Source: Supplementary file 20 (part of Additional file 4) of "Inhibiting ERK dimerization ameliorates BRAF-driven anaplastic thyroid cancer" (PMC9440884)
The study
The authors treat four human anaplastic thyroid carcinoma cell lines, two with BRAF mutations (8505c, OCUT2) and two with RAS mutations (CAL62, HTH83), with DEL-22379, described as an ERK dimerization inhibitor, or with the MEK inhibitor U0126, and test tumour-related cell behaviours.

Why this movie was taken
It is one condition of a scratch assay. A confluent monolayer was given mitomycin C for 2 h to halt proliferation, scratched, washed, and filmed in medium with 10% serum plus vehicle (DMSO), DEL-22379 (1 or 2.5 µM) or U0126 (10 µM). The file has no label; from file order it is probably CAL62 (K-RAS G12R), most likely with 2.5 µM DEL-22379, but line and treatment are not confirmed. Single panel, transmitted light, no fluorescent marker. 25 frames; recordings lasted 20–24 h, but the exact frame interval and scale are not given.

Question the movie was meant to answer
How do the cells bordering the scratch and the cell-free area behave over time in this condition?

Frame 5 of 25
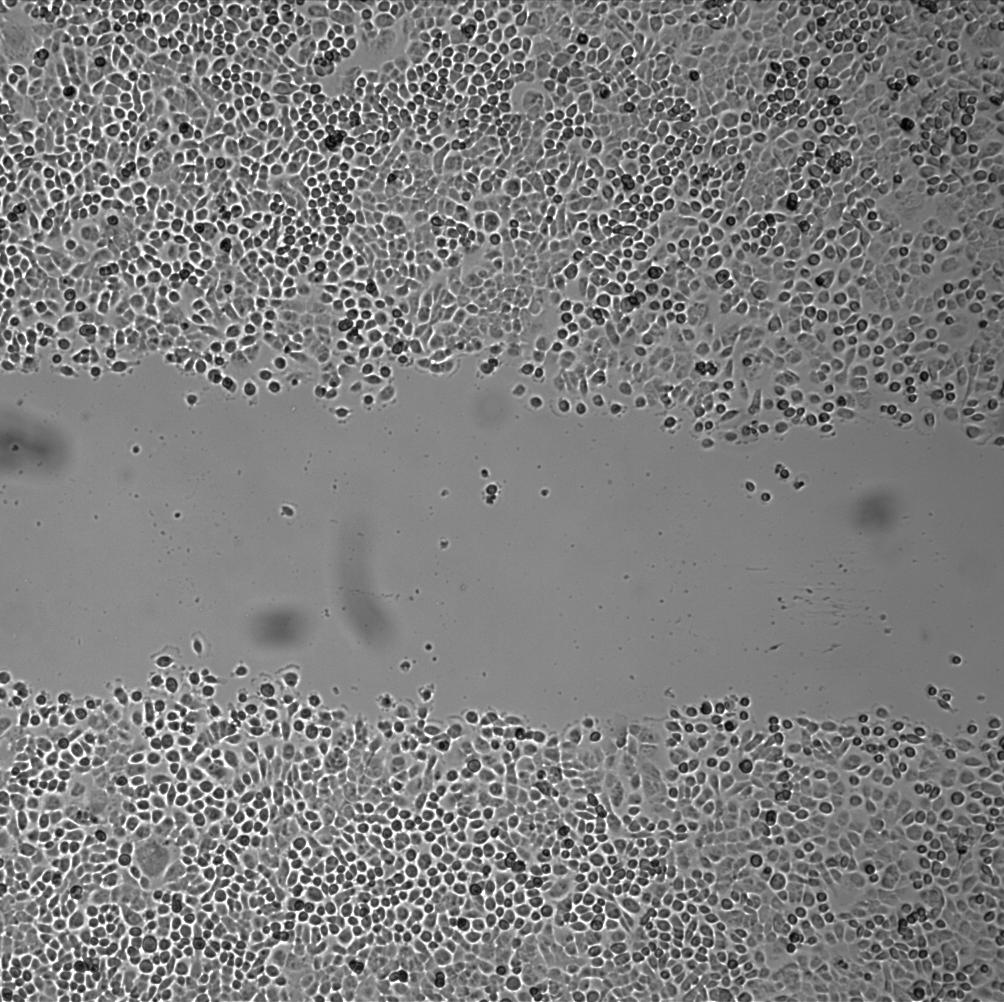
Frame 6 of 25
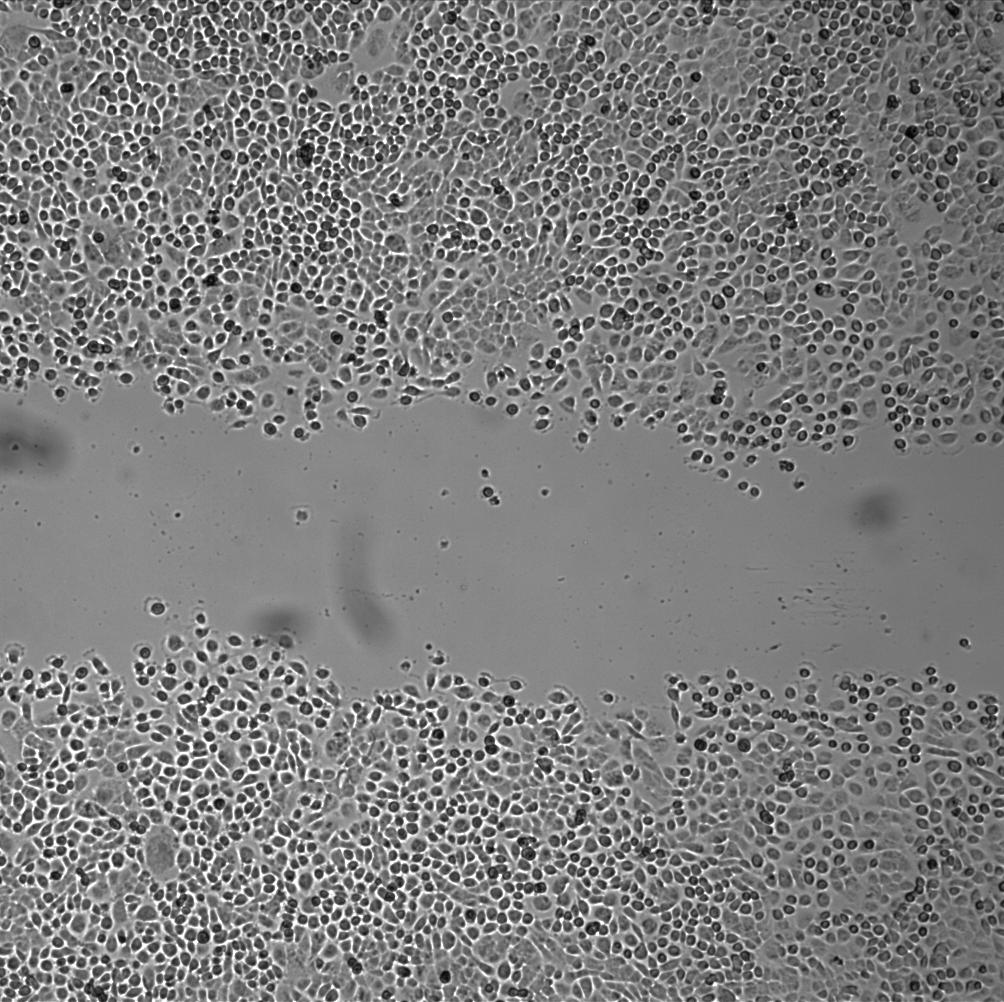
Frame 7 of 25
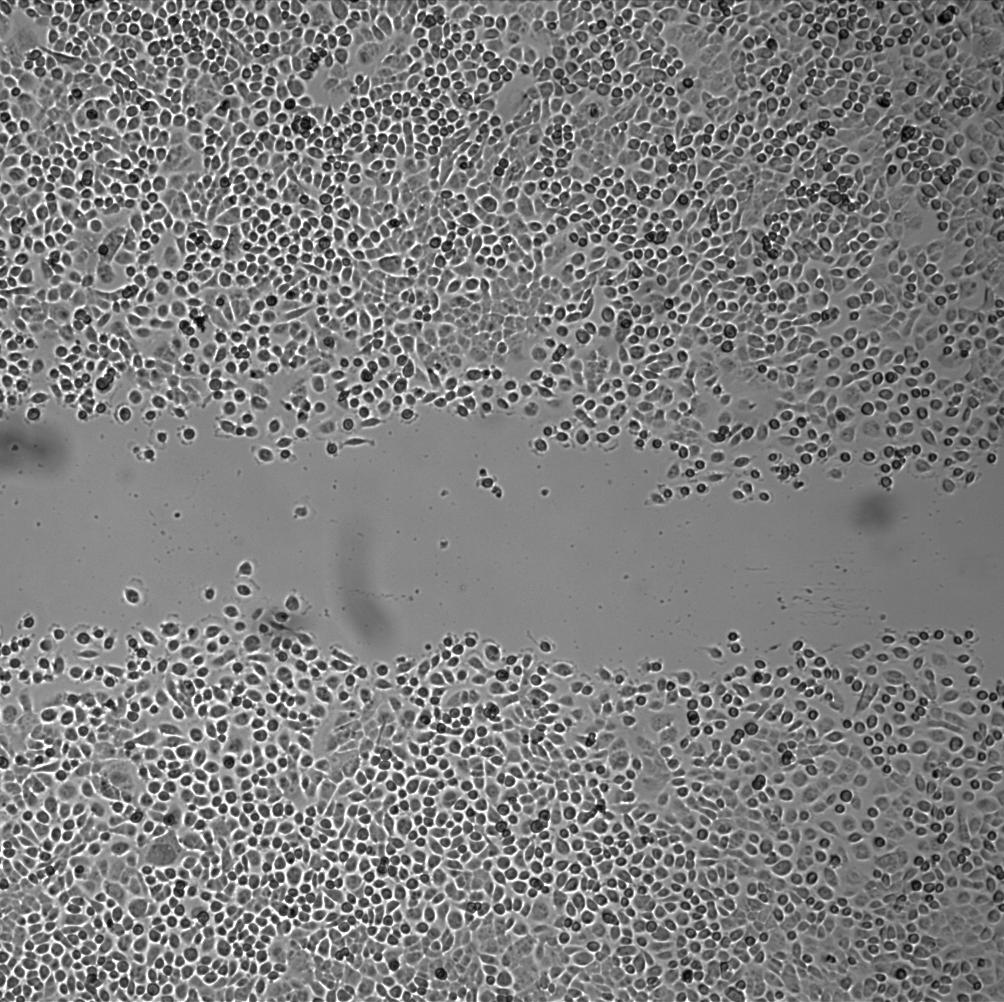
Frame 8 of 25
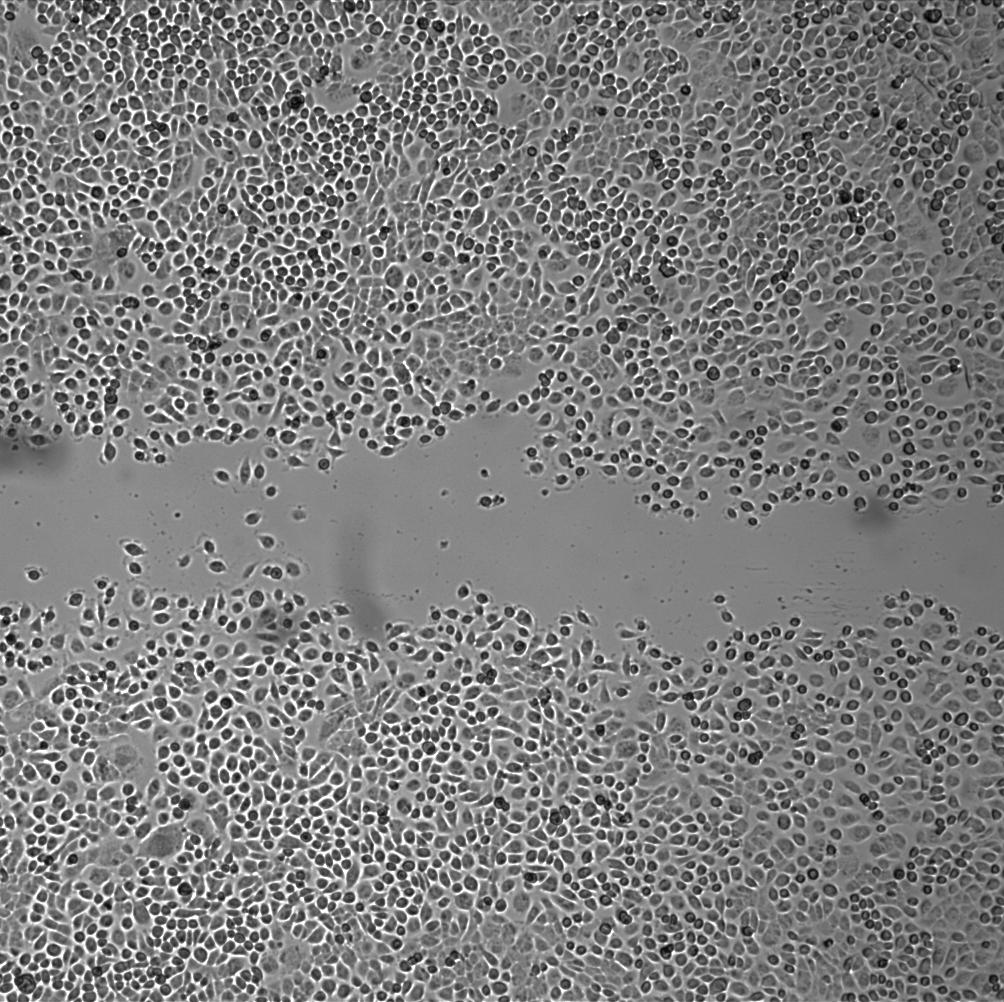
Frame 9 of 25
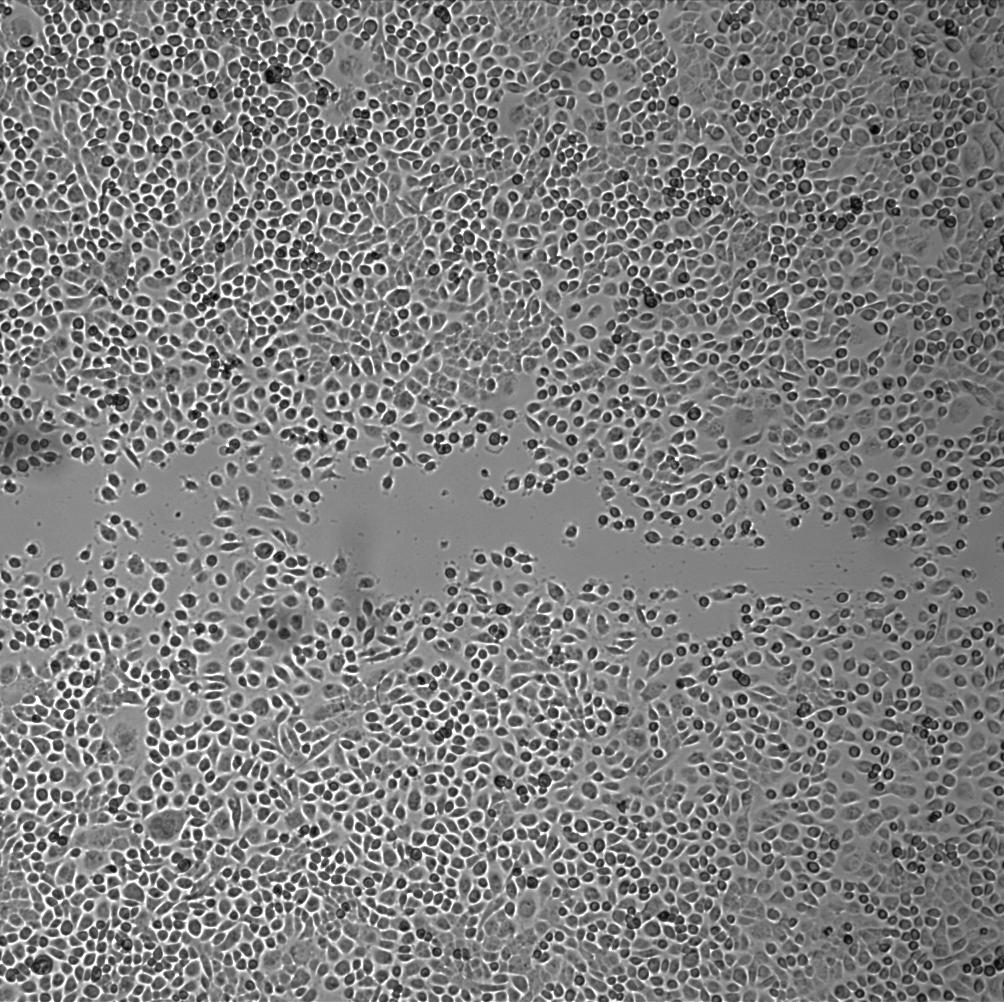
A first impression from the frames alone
A giant cell rounds up for many frames and then respreads without visible division. Frames: the cell lies flat early, draws in and darkens over about frames 7-9, stands smooth and round from about frame 10 to 17-18, and then becomes angular and lens-shaped through frame 25. If frames are evenly spaced over 20-24 h, the round phase lasted many hours. Established: long mitotic arrest can end in slippage back to interphase, and mitomycin C damage usually blocks entry to mitosis. Rounding also came as neighbours thinned out, and respreading came after the layer refilled, the reverse of simple crowding. Inference: mitotic arrest and slippage in a polyploid cell, reversible loss of adhesion, or a density-linked contraction cycle.

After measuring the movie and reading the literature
A giant cell bunches up, then partly relaxes
One giant cancer cell in a healing cell layer pulls in its thin edges and looks round for about eight of 25 frames, then becomes angular again without dividing; this may be an ordinary shape change of a non-dividing cell, but a stalled division cannot be excluded without a DNA marker.

What decides between a stalled division and an ordinary shape change, the state of the chromosomes, cannot be tested in this unlabelled film. That limits everything below.

The giant cell is real and is one cell. I followed it by eye in all 25 frames. It does not visibly divide or detach, and the lens-shaped cell at the end is the same cell.

Two parts of the first reading change. The cell does not begin flat: in frame 1 it is compact, dark and haloed, and it flattens in frames 2-4 as the sheet does. And the respreading is small. Hand-traced area falls from 1,313-1,569 px2 in frames 3-6 to 741-809 in frames 12-16 and recovers only to 970-1,133; automatic contours show almost no recovery. Shape changes more: eccentricity is 0.83-0.88 at frames 6-8, about 0.4 when round, and 0.8 at the end.

A dark granular body is visible inside a pale skirt before the round phase (frames 7-8) and after it (18-20). The skirt is what goes and partly returns. The interior is lobed in frames 9-11 and mottled later, with no plate or furrow.

Whole-field contrast changes too, so some darkening is shared or optical. But the cell's ring correlates only 0.20 with its neighbours' halo, and the ratio rises from 0.76 to 1.00 at frame 12. Against this, the ratio is again 0.98-0.99 in frames 24-25.

Counts narrow the claim. Of 4 giants looked at in this movie, 1 shows the sequence; two nearby giants stay flat or strap-like. A companion cell that looked synchronous does not brighten when measured, so I no longer use it. Local density was not higher during rounding, so crowding is not shown to be the cause. In other movies, 0 of 4 show the full sequence. One giant in MOESM18 contracts from 558 to about 390 px2 and relaxes to 472-510, with nucleolus-like spots visible throughout. That is the best support for compaction in interphase.

My choice is reversible interphase compaction, about 65%; slippage or endomitosis about 18%. The nearest paper opened is on interphase rounding after partial loss of adhesion; slippage and endomitosis papers rest on chromosome reporters. The source paper measures wound area at 0 and 20 h, and the passages and figures I read do not mention these cells. With one cell, no label and no known treatment, interest is low.

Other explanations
1. Mitotic arrest and slippage (or endomitosis) in a polyploid cell: about 18%. For: one cell only, not its giant neighbours; rounding for about 8 frames, no division, partial flattening. Against: same compact look in frame 1; nucleus-like dark body visible on both sides of the round phase; mottled texture, no plate; mitomycin C usually holds cells before mitosis (established knowledge). Decisive test, chromosome imaging, cannot be run.
2. Focus or phase-contrast change as the whole explanation: about 7%. It contributes to darkening and halo. Against: ring/local correlation 0.20, outline and area change.
3. Dying, engulfing or fusing cell: about 8%. Bright granules at frames 22-25 could be vacuoles or early stress. Against: the cell persists intact.
4. Tracking error: under 2%.
Adhesion loss versus contractility are mechanisms inside the best explanation and cannot be separated here.

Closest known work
Nearest: PMC10165398 (opened), interphase cells round actively by actomyosin after partial loss of adhesion and can respread. Same kind of shape change; theirs is forced by Accutase. What is left as new is only one spontaneous example in a giant cell within a sheet.
PMC8257792 (opened): mitotic slippage filmed in oesophageal adenocarcinoma cells, up to 3 h in a broad metaphase before a nucleus re-forms; chromosome evidence that is missing here.
PMC9957731 (opened): polyploid giant cells in restitution multipolar endomitosis, with H2B and tubulin reporters.
PMC5177773 (opened): endocycle and endomitosis of giant cells after paclitaxel.
PMC4773363 (opened): SW1736 anaplastic thyroid cell dividing one into four.
PMC7614879 (opened): Ras-ERK in mitotic rounding and respreading of dividing cells.
PMC9960874 (search abstract only): slippage in doxorubicin-treated giant cells.

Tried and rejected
Companion cell as evidence of a shared local change: withdrawn, ring flat. Shared behaviour of giants: not supported, 1 of 4 in this movie. Automatic contours: failed at frames 1-3, 18, 19 of the main cell and 20, 22 in MOESM18. Crowding as driver: not supported. Pure focus artefact: not sufficient. Tracking swap: rejected. Disc detector: also hit dark debris (main) and a fixed speck (MOESM22), and by design it finds round giants only. Drug dependence: not testable, conditions unlabelled.

